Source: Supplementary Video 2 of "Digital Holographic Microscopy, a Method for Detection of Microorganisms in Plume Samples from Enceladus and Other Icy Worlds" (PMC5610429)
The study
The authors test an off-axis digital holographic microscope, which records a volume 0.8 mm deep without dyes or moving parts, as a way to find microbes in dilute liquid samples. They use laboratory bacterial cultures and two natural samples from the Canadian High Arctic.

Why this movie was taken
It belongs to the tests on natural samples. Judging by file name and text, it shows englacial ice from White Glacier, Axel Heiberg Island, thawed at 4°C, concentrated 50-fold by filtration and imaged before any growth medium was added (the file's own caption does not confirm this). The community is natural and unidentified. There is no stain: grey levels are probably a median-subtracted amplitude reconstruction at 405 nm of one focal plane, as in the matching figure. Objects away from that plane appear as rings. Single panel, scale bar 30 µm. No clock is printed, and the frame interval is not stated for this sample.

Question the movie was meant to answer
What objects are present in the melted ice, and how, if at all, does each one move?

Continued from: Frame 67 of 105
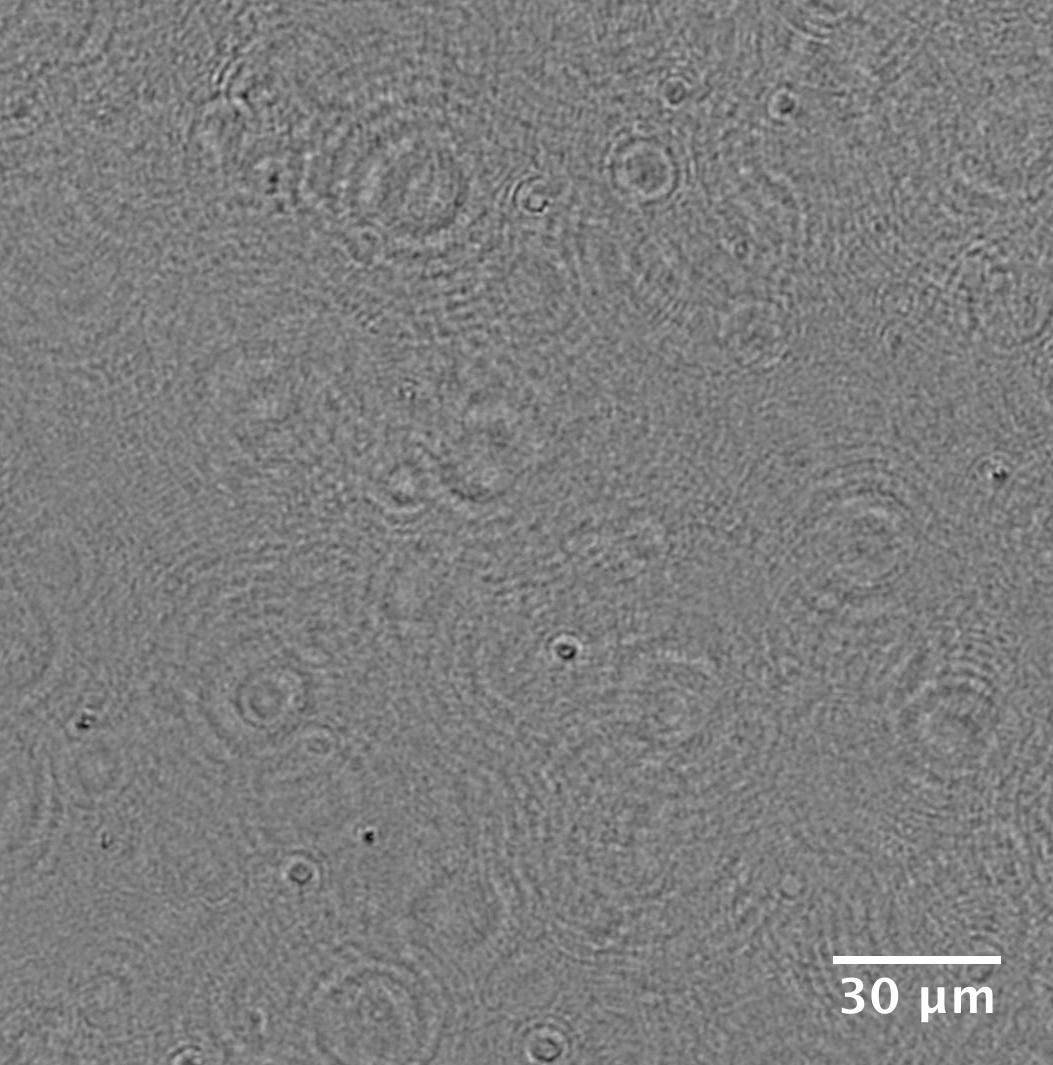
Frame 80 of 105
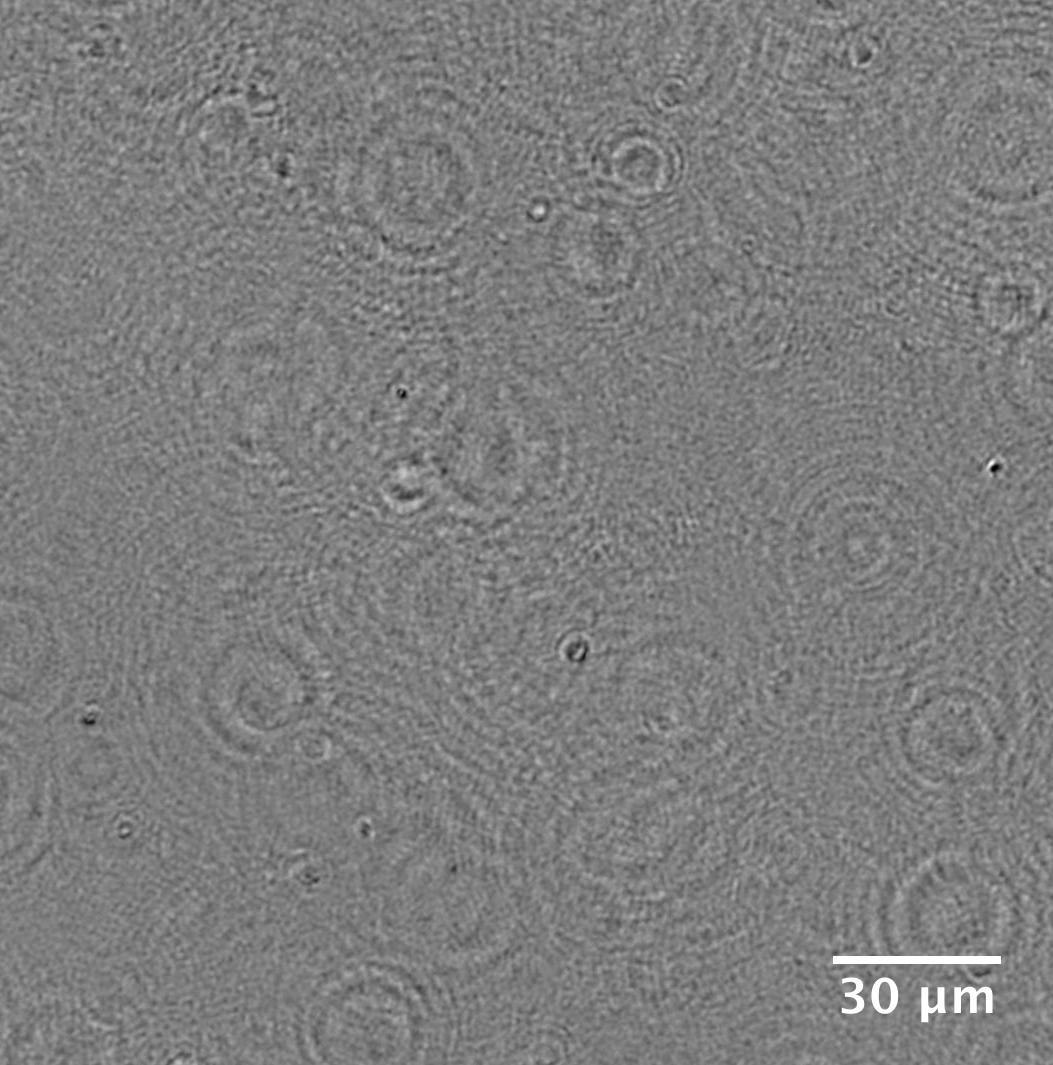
The likely swimmer still swims on its own heading, and its track is nearly continuous. The cell in the upper part travels about 17 µm toward the right and top of the field, roughly 2.1 µm per new image on average. It covers about 3 µm by frame 71, but frames 68 and 70 are repeats, so this is two steps of about 1.5 µm; afterwards the steps average about 2.3 µm. Much of the apparent acceleration therefore comes from the repeated frames, and a path tilting less into depth could explain the rest. Its core changes between a dark spot and a soft ring, so it is probably moving in depth or turning.

Most compact bodies shift about 1–2 µm in mixed directions, so the weak rightward drift cannot be separated from thermal motion over this interval. The ringed body near the swimmer stays within about 1 µm, so it gives no sign of being a second swimmer. The old neighbour vanishes and returns almost in place, as small depth shifts or turns would produce. A small lower-left body moves about 4 µm, too little to exclude diffusion.

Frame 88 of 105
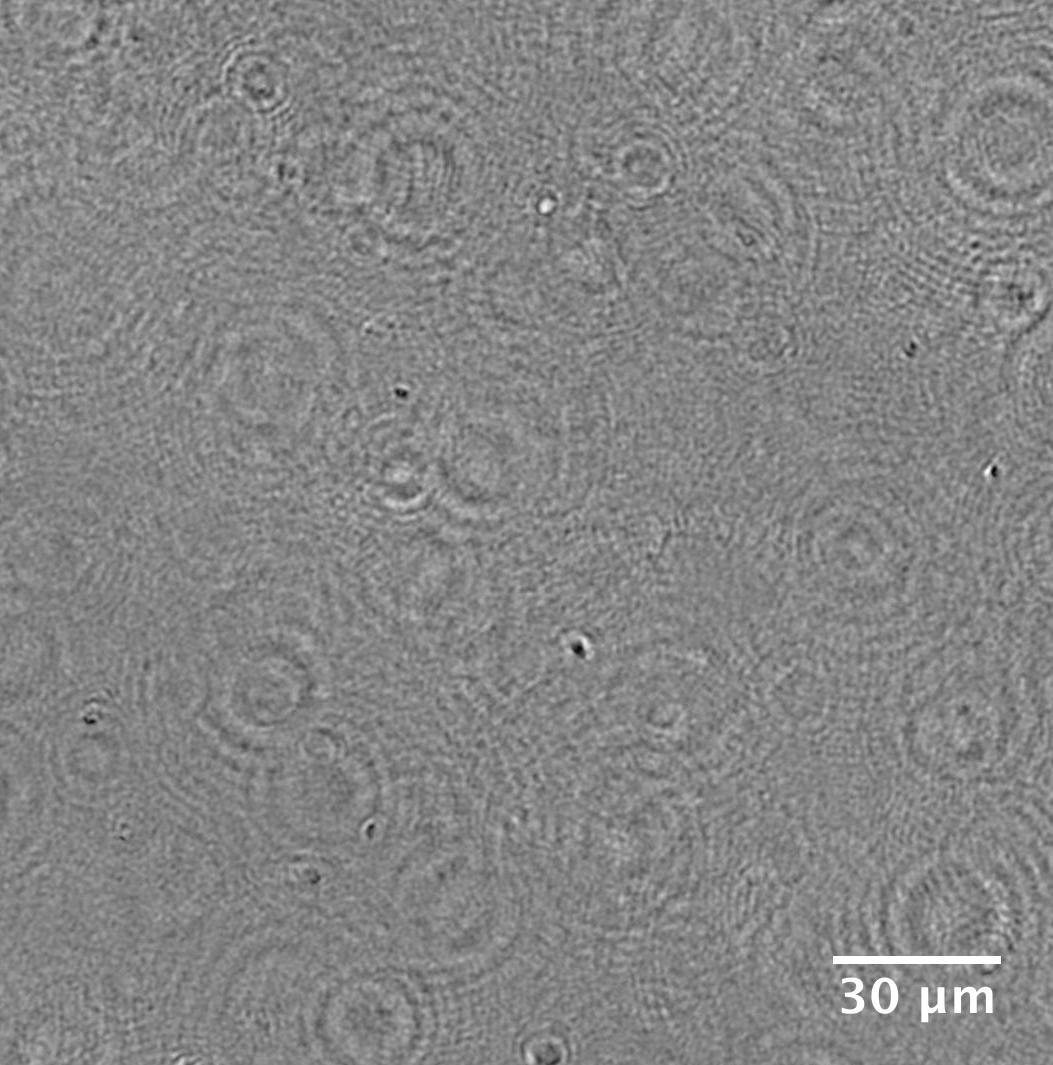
The likely swimmer goes on along its course and dims as it nears the top edge. Its dark core moves about 5 µm toward the right and top between frames 80 and 85, in three real steps once repeated frames are left out, so about 1.7 µm each and little different from its usual pace. The core then fades to a weak trace, which at frames 87 and 88 lies about 2 µm farther along per step. The cell has therefore not stopped; a path tilting into depth would explain the fading.

The rest of the community shows no propulsion. The old neighbour darkens in place, a body in the upper part becomes a bright spot within about 1.5 µm, and the central body changes from a ring to a dark, bright-edged core. Small depth shifts or turns explain these. The ringed body at the bottom edge, faint at frame 80, is clear again by frame 83 where it stood before; a body near the right edge sharpens in place. Both probably drifted back into focus, so neither is a second swimmer.

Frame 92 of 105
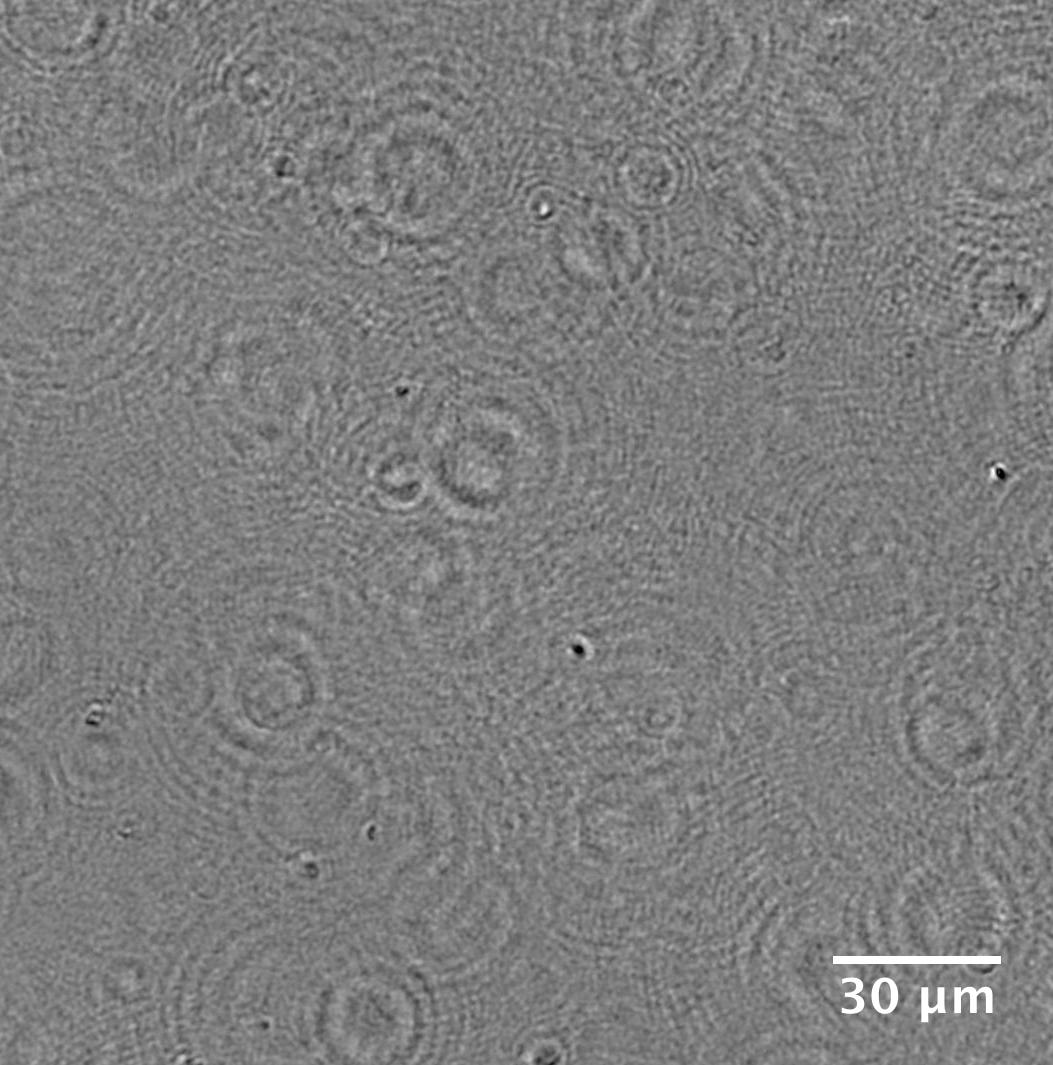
The likely swimmer probably reaches the top edge of the field still swimming. Its trace is too weak to be sure of at frames 89 and 90, but a faint dark core lies almost at the edge at frame 92, about 5 µm beyond its frame 88 position and close to its old line. That is three new images at about 1.7 µm each, near its usual pace. Propulsion therefore seems to hold to the end of the visible path, although a core this faint is less secure than the earlier track.

The cells or grains left in view show only what heat can do. The central body and the old neighbour stay within about 0.6 µm, and the body near the right edge shifts only about 1.3 µm as its core darkens. The bright spot in the upper part gains a ring, while a small dark spot at the upper right fades where it stood. A ringed body in the upper part moves about 1–2 µm, still too little to suggest swimming. Small changes in depth or orientation explain these. Broader ring patterns also strengthen or rearrange nearly in place, so particles at other depths are probably shifting too. Dormant cells would behave the same way, so this stillness does not mean they are dead.

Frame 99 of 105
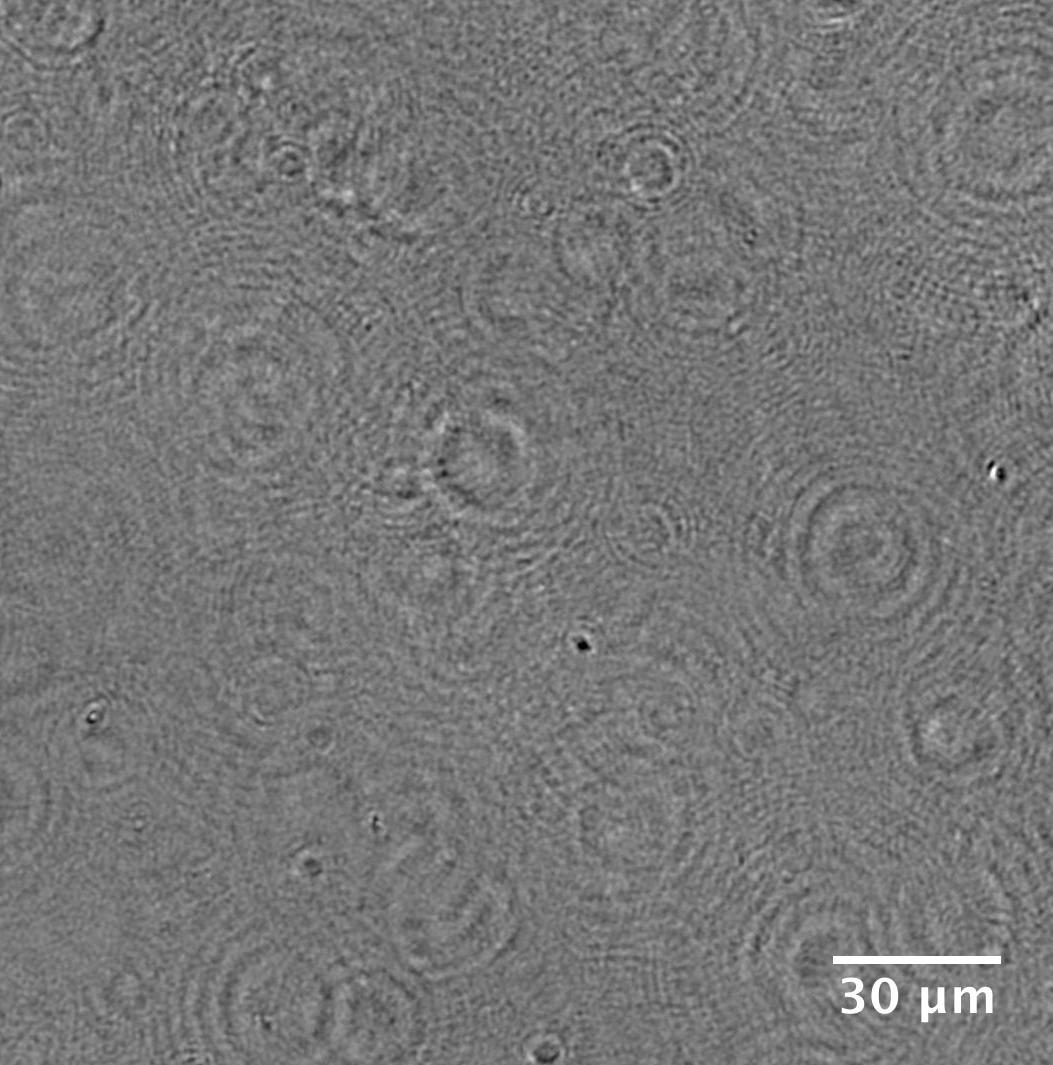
The likely swimmer leaves the field: its faint core touches the top edge at frame 93, still on course, and nothing follows it inside. Its propulsion can no longer be judged. A ringed feature strengthens at the top edge, but it stays in nearly the same place, so it is more likely another particle than the cell returning.

The remaining community shows no directed travel. The old neighbour keeps a dark core for several frames, then dims by frame 97 and is lost by frame 99 without moving sideways, as when it faded before. The bright spot in the upper part becomes dark, fades, regains a ringed core and fades again, all within about 1.5 µm. Such reversals fit thermal wandering through the thin focal layer, or tumbling, better than steady sinking. The central body and the one near the right edge shift only about 1 µm or less, so any drift is too slow to see over this interval.

A broad ring pattern right of centre strengthens in place, probably as its out-of-focus source changes depth. Dormant cells and mineral grains would still look alike.

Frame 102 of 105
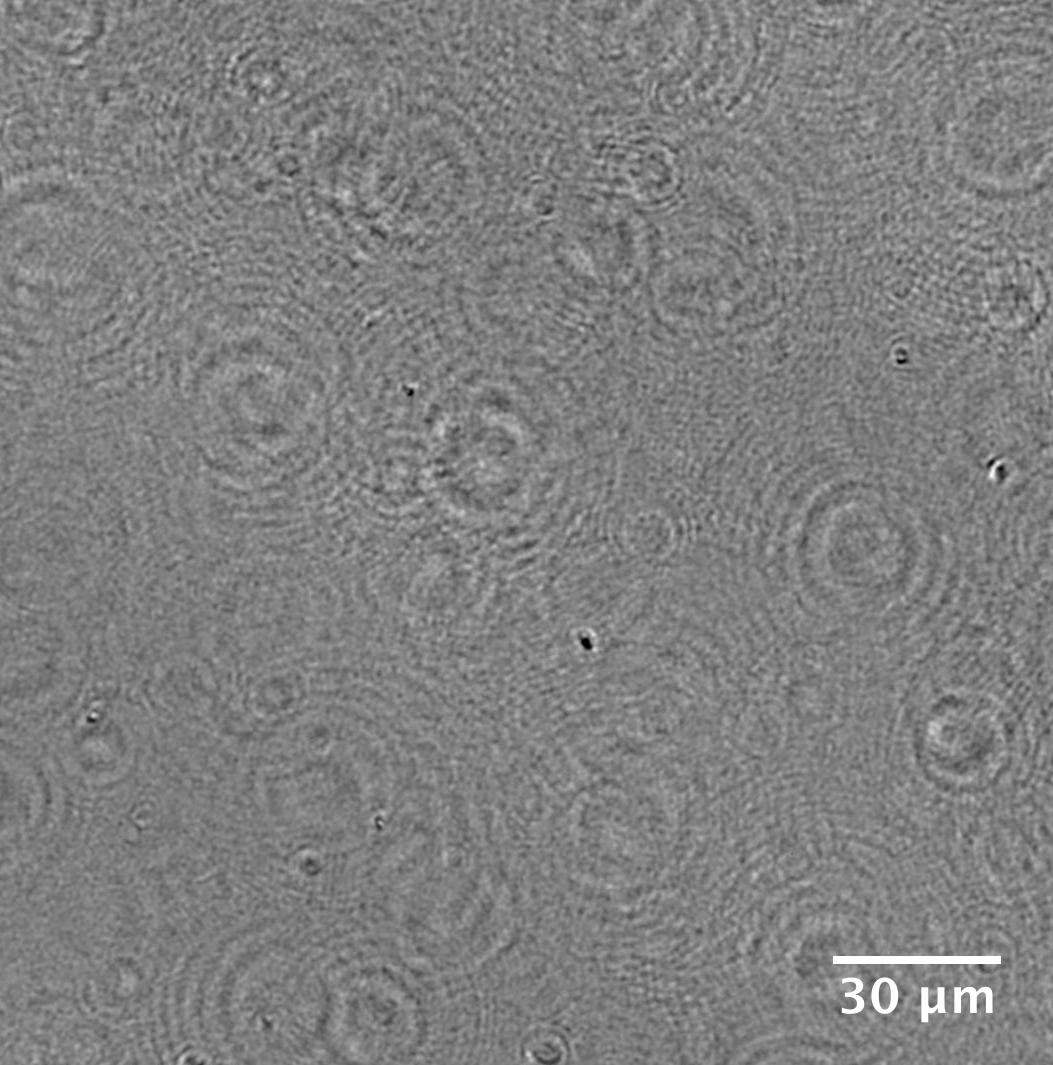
The old neighbour has returned to the focal layer where it was lost, which again fits thermal wandering in depth or turning rather than travel. A bright spot marks its place at frame 100 and a dark core at frame 102, with little sideways shift. A micrometre-sized mineral grain would be expected to sink at several micrometres per second, whereas bacteria lie close to the density of water (PMC8401815). Repeated returns therefore suggest a light particle or a non-swimming cell, unless the body is held in place.

A small body at the upper right, close to where a dark spot faded earlier, likewise sharpens between frames 100 and 102 within about 1 µm. It is probably the same particle returning to focus, not a new swimmer. The ringed body in the upper part loses its bright rim in place, and the central and right-edge bodies shift less than about 1 µm, so no flow shows over this interval.

The likely swimmer, which left across the top edge, has not come back. Only one directed path has been seen, and the stationary bodies could be dormant cells or grains.

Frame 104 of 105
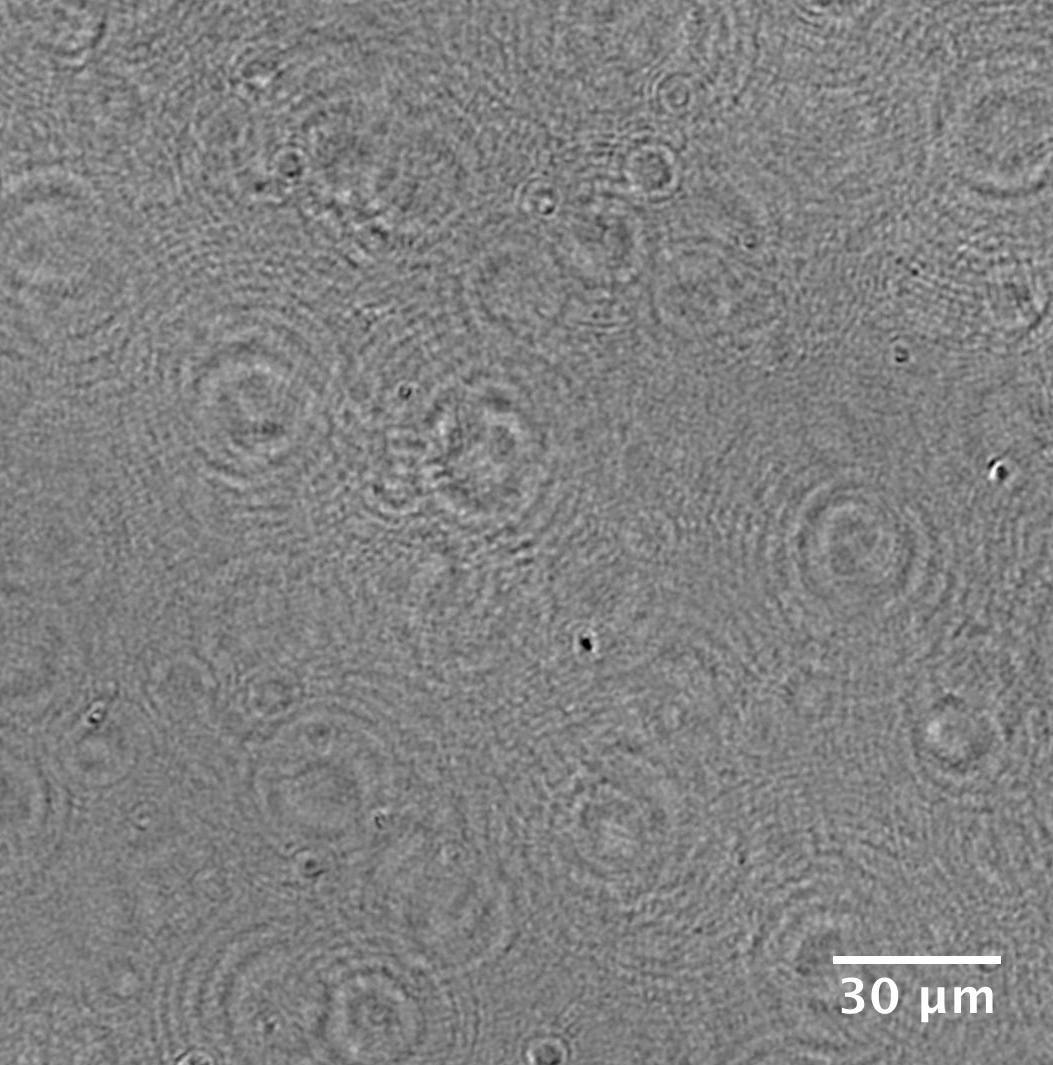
The suspension is still only jostling, and no cell shows propulsion over this interval. Frame 103 repeats frame 102, so this is one real step. The old neighbour turns from a dark core to a small ringed spot while shifting less than about 1 µm, so it has probably drifted slightly in depth or turned again. Three bodies in the upper part gain clearer rings or cores nearly in place, while the small upper-right body softens where it stood. The central and right-edge bodies move at most about 0.5 µm. Thermal motion explains these opposite changes in focus without a shared drift or sinking.

A small ring near the top edge becomes clearer where a ringed body had stood beside the swimmer's path. It has no path of its own, so it is not the swimmer returning. One nearly unbroken track, crossing the field until it met the top edge, is therefore the movie's only good evidence for a motile cell. The other bodies could be dormant cells, living cells that are not swimming, or mineral grains, and movement alone cannot separate these.

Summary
The suspension is a natural, unidentified community in which living cells and mineral grains cannot be told apart by appearance. Heat jostles them, and a cell that still has energy and working flagella could also swim. One body probably did. It can be followed from near the left-centre of the field at frame 1, past a neighbour around frame 5, to the top edge at about frame 93, some 135 µm away. About a third of the frames repeat the one before, which makes its pace look uneven; counted over the 71 different images, it advances steadily by about 2 µm each time. Two larger jumps, at frames 2–3 and 49–50, coincide with abrupt changes across the whole field, so recording time was probably lost there.

The other bodies mostly changed focus in place. Many also drifted slowly, up to about 10 µm over the movie, mainly rightward and slightly toward the top. This is at most a tenth of the swimmer's rate, so drift cannot explain its path. No division was visible.

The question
The movie answers it partly. It shows compact bodies about 2–3 µm across, an irregular particle, and many out-of-focus objects whose true sizes are hidden by their rings. Most show thermal jostling, small changes in depth or orientation, and slow drift. One shows directed travel, best explained by swimming, and no second body does. Frames 3–36, 50–60 and 63–85 are the clearest evidence. The core is faint around frames 37–39, 43–46 and 62 and after 86, but traces lie on the same line at the expected spacing, so one cell throughout is likely. The movie cannot identify species, show flagella or separate non-swimming cells from grains. Without a frame interval, it gives no true speed.

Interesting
The swimmer kept a nearly constant heading, with gentle bends and no visible reversal. It could swim smoothly with few reorientations, be steadied by its length or flagella, as in some archaea (PMC7478972), or be following a gradient. The recording might also be too short for thermal turning to show. I am fairly sure of the heading, but the cause is a guess. Tracking many cells in three dimensions with known timing, with and without imposed gradients, would test this; adding an uncoupler should stop propulsion.

The old neighbour repeatedly faded and returned, for example at frames 97–102. It could be a near-buoyant cell or particle wandering in depth, or an elongated one turning. I am confident of the fading but not its cause. Refocusing each hologram through depth, then staining for DNA, would help.

The slow drift was uneven: the central body moved about 10 µm, but the right-edge body only about 2 µm and the large ring pattern on the right almost none. Weak flow varying with depth is likely; attachment of some cells or grains to a wall is possible. I am fairly sure of the difference. Measuring depths and adding tracer beads would separate these.

